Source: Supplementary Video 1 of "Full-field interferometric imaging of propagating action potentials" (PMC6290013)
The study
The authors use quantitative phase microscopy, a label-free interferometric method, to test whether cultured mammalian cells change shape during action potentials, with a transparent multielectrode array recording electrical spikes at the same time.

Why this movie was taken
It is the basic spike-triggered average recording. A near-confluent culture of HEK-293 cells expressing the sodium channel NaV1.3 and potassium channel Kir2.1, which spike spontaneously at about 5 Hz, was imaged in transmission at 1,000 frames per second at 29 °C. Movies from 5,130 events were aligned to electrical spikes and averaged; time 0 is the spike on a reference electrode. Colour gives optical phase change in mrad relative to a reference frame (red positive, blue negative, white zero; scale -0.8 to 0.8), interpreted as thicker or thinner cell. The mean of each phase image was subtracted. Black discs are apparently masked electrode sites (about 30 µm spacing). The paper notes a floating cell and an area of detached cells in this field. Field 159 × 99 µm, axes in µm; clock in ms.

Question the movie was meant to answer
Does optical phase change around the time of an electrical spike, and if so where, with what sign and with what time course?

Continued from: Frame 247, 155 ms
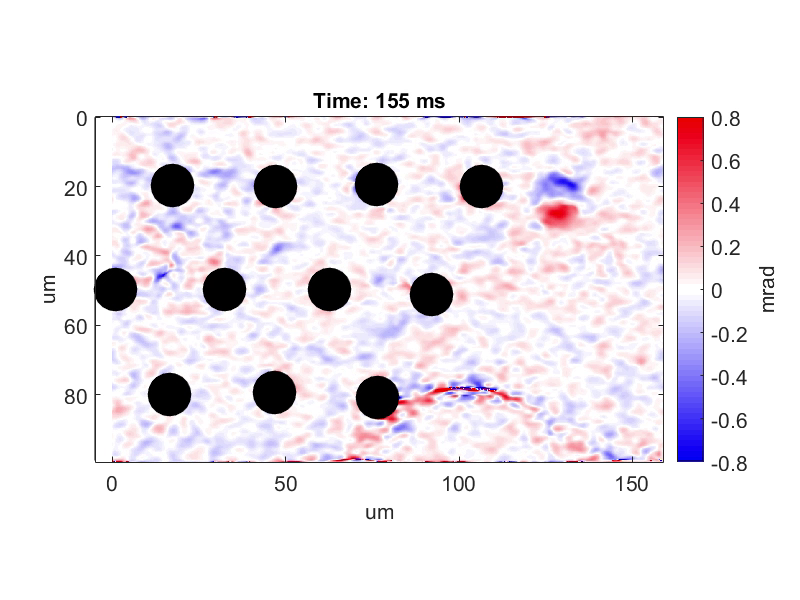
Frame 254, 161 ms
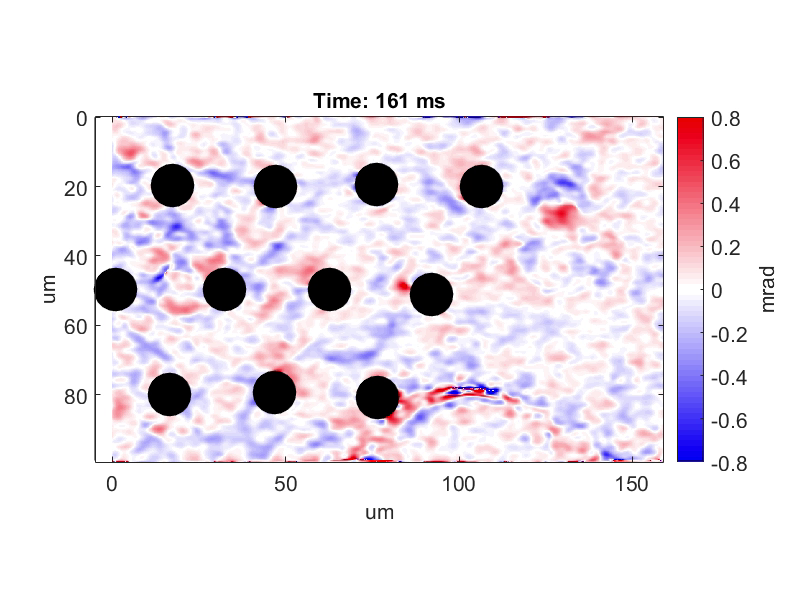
The sheet's next spike gathers strength: the movement that began on the leading side near 152 ms becomes clear from about 158 ms, and by 161 ms attached cells rebuild the earlier deformation pattern at roughly 0.2 to 0.4 mrad. The compact thick spot beside the last middle-row electrode sharpens to about 0.6 mrad, the thin strip between the middle and lower rows deepens, and thick and thin patches around the leftmost electrodes regain about half their first-spike strength. Each cell thus seems to repeat its own shape change, as expected if membrane voltage acts on fixed cortical and adhesive constraints, and if NaV1.3 has recovered from inactivation.

Far-side cells lag, at about a third of their earlier strength and still close to noise, consistent with a wave starting from the same side. The slower rise, spread over many milliseconds where the first took about 4, probably reflects variable intervals blurring the average, with the earliest next spikes contributing first.

The possible floating cell's paired signs weaken, but its earlier fluctuations make any link to this spike doubtful.

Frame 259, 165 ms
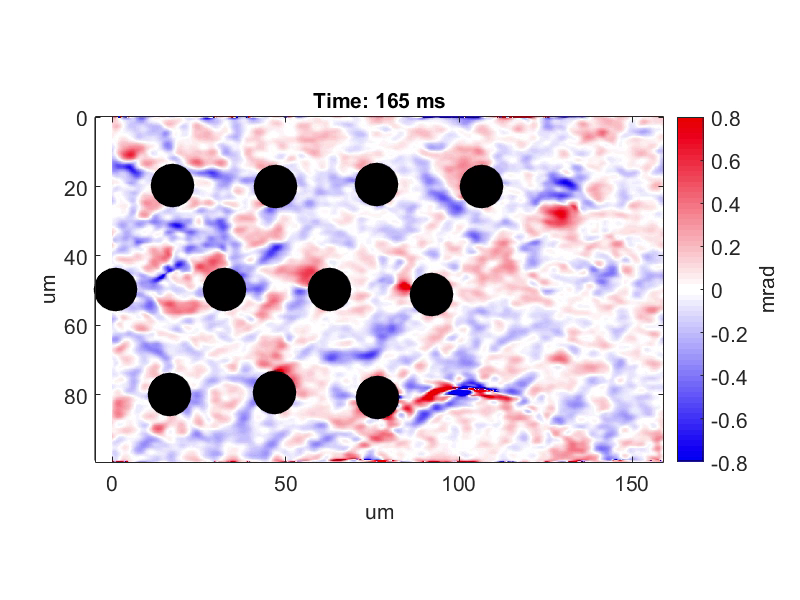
The second spike is now recruiting the rest of the sheet, and its cells again take up the shape changes they made in the first. The thick region beside the last top-row electrode and its bordering thin band, weak at 161 ms, strengthen steadily to about 0.3 to 0.4 mrad. The strip between the middle and lower rows deepens, patches around the leftmost electrodes reach about 0.3 to 0.5 mrad, and on the far side a faint thin region with thicker neighbours emerges from 163 ms.

Far-side cells thus again respond some 5 ms after the first ones, which supports a repeated wave from the same side, probably carried by gap-junction current and NaV1.3. Individual cells still rise more slowly and less strongly than in the first spike, as expected if variable intervals smear this average; a weaker response per spike is less likely but not excluded.

The possible floating cell keeps its paired signs almost unchanged, so its weakening by 161 ms was probably unrelated wandering.

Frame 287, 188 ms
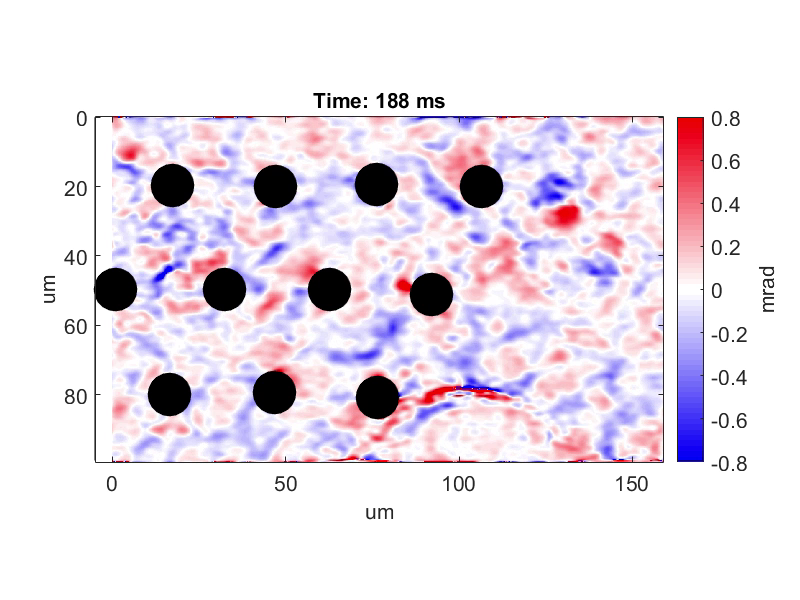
The sheet has passed from recruitment into the sustained phase of its second spike, with most cells holding the shape they took on the way up, at about 80% of the first-spike strength. The thick region beside the last top-row electrode and its thin band stay near 0.3 to 0.5 mrad, and the compact spot beside the last middle-row electrode stays strong. Cells probably remain depolarized while Kir2.1 passes little current, as in the first spike.

On the far side, the thin region and its thick neighbour strengthen to about 176 ms and then persist. Because this late pair returns with the spike, it more firmly belongs to attached, late-firing cells. The bands at the near end of the detached-cell border have returned too, so cells at that edge take part in the response. Around the leftmost electrodes, several patches fade modestly by 188 ms, so recovery again seems to begin where the wave began.

The average rise is half complete near 160 ms and takes about 12 ms at each place, so intervals probably cluster around 160 ms within several milliseconds, a rate nearer 6 Hz than 5. The possible floating cell is steady to about 176 ms and then strengthens, again some 15 to 25 ms after the spike, as it did the first time.

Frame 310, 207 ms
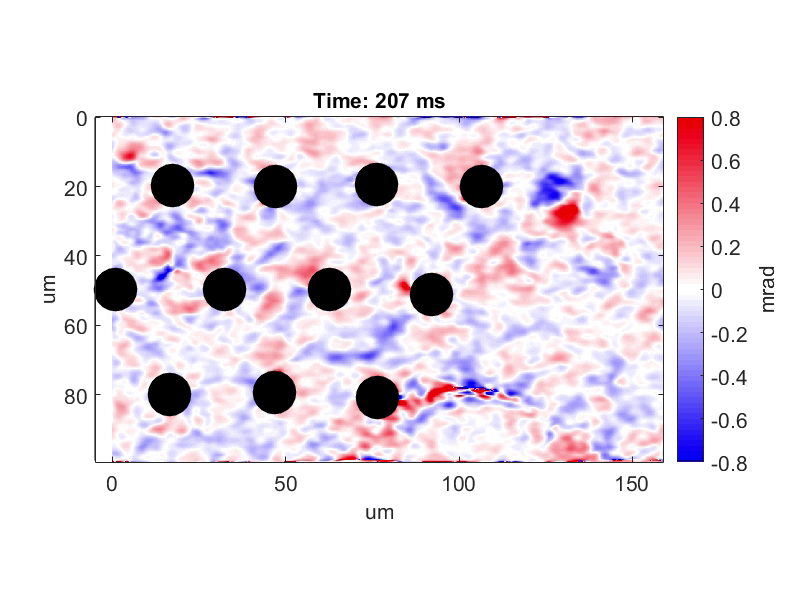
The sheet is now relaxing from its second spike along the same shape change, with Kir2.1 probably repolarizing cells as it did after the first. The thick region beside the last top-row electrode and its thin band fade by about a quarter. The far-side thin region and its thick neighbours weaken more, mainly after about 198 ms, and patches around the leftmost electrodes continue their modest decline. The strip between the middle and lower rows and the compact spot beside the last middle-row electrode fade less. About three-quarters of this spike's deformation still remains, so recovery is at an early stage.

This comes some 45 ms after the second onset, when the first response had fallen a little further. Recovery is thus again slow and without overshoot, and the variable intervals blurred into this average could account for its extra delay; phase still cannot separate slow repolarization from cortical recoil.

The possible floating cell's paired signs strengthen while attached cells relax, as they also did after the first spike. That reopens a delayed, spike-linked motion, but wandering remains possible given its earlier fluctuations.

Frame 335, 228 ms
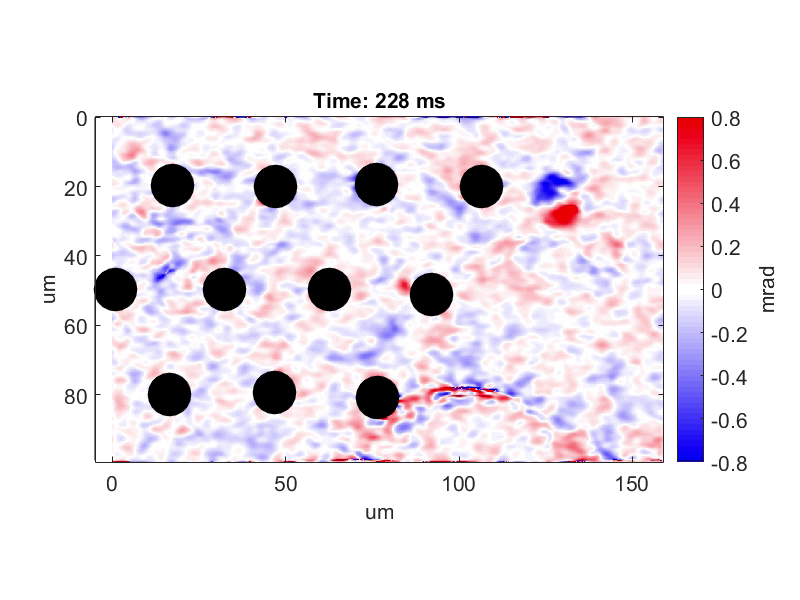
The attached sheet is a little more than halfway through recovery from its second spike: about 45% of this spike's deformation remains, sinking in place with no overshoot. Around the leftmost electrodes, patches fall from about 0.3 to 0.1 mrad, close to the residual noise. The strip between the middle and lower rows thins and fragments but keeps about half its strength, and the compact spot beside the last middle-row electrode shrinks with some flicker. These two are again among the slower regions, about 65 ms after onset, and across the sheet the regions that relaxed slowly after the first spike do so again. Recovery speed thus seems to be a property of each cell, perhaps its local Kir2.1 current or cortical stiffness.

The thin streak near the first middle-row electrode outlasts its neighbours. It deepened with each spike and relaxed little in its core, which suggests a margin pulled by the response that recoils very slowly, with some drift.

The possible floating cell strengthens to about 0.8 mrad as the sheet relaxes, much as it did near 57 ms. That modestly favours a lagging, spike-linked motion, although its strengthening near 148 ms, while the sheet was at rest, still fits wandering.

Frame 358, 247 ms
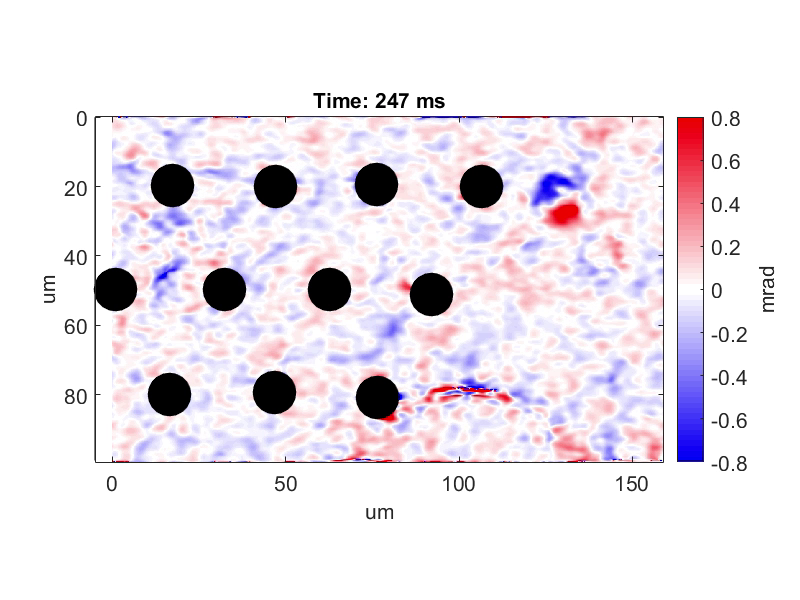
The attached sheet nears the end of its recovery from the second spike, with Kir2.1 presumably holding most cells near the resting potential again. By 247 ms, nearly 90 ms after the second onset, many cells are close to residual noise, but about 30% of this spike's deformation remains, somewhat more than at the same stage of the first, when about a fifth was left. Variable intervals or incomplete recoil before this spike could explain the difference. The slowest regions leave the clearest remnants: the strip between the middle and lower rows flickers at about 0.2 to 0.3 mrad, and the compact spot beside the last middle-row electrode is small and fading. No cells overshoot and no new wave starts. With intervals near 160 ms, the next would be due at about 320 ms.

The streak near the first middle-row electrode persists, deeper than between the two spikes, as expected for a margin that moves with each spike and recoils little; slow drift may add to it.

The possible floating cell stays near the scale limit with little trend, so its displacement does not follow the sheet's relaxation. Lagging, spike-linked motion and wandering both remain possible.

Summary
NaV1.3 opening depolarizes these HEK-293 cells and Kir2.1 restores rest; gap junctions of connexins 43 and 45, known from other work (PMC11346430), probably pass the spike between neighbours. Voltage itself is not imaged. The averaged sheet was mechanically quiet until about -3 ms. By -1 ms cells around the leftmost electrodes formed adjoining thicker and thinner regions, and by 4 ms the far side had joined, consistent with a depolarization wave of about 30 µm per ms. Cells held this shape through about 10 ms, then relaxed in place without overshoot: half by 50 to 60 ms, four-fifths by 84 ms and nine-tenths by 117 ms. From about 152 ms the next spike rebuilt the same pattern at about 80% strength, in the same order; it was half risen near 160 ms, sustained to about 188 ms, and about 30% of it remained at 247 ms. Voltage-dependent membrane tension acting against cortex and adhesions probably drives the change; slow recovery could reflect gradual repolarization, cortical viscosity or averaging over variable spikes. Bands along the near part of the detached-cell border followed both cycles beneath their noise. The possible floating cell did not follow the sheet's time course, but grew some 15 to 25 ms after each spike, on top of wandering.

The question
Yes: phase changes reproducibly around the spike across most of the attached sheet. Frames from -3 to 4 ms show onset, 10 ms the sustained phase, 31 to 117 ms the recovery, and 152 to 247 ms the repeat. The sign is mixed: thicker and thinner regions adjoin at cell scale, about 0.2 to 0.6 mrad in the clearer patches, suggesting redistribution within cells. Each place rises in about 4 ms and takes over 50 ms to half recover. The movie answers timing and location clearly, but sign only partly: mean subtraction hides uniform change and cell outlines are invisible. If the smooth area inside the detached-cell border is bare substrate, its apparent rise of about 0.07 mrad implies that attached cells lose slightly under 0.1 mrad on average, so net swelling is unlikely. The movie cannot establish the mechanism or exclude a small refractive-index contribution.

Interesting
1. The deformation crosses the sheet at about 30 µm per ms (3 cm/s), starting on the same side in both spikes. In other work, sheets of such cells carry voltage waves of about 2 cm/s at room temperature, which spread from spiral sources without pacemaker cells (PMC3877367), so the source may be a re-entrant wave outside this field. I am confident of the sequence and speed, less of the carrier. Map spike times over a wider area, then block gap junctions with carbenoxolone, checking for off-target effects.

2. Cells repeat their own shape change in the second spike (map correlation about 0.96), so each may have a mechanical fingerprint set by cortex and adhesions. I am confident of the repetition, but only guessing at the cause. Map actin and focal adhesions in the same cells, then soften the cortex with low-dose latrunculin.

3. Regions that recover slowly after the first spike, such as the compact spot beside the last middle-row electrode, also recover slowly after the second. Local Kir2.1 current or cortical viscosity could differ there. I am fairly confident of the pattern; the cause is open. Image voltage and phase together: phase outlasting voltage would favour viscosity, and partial barium block of Kir2.1 would test repolarization.

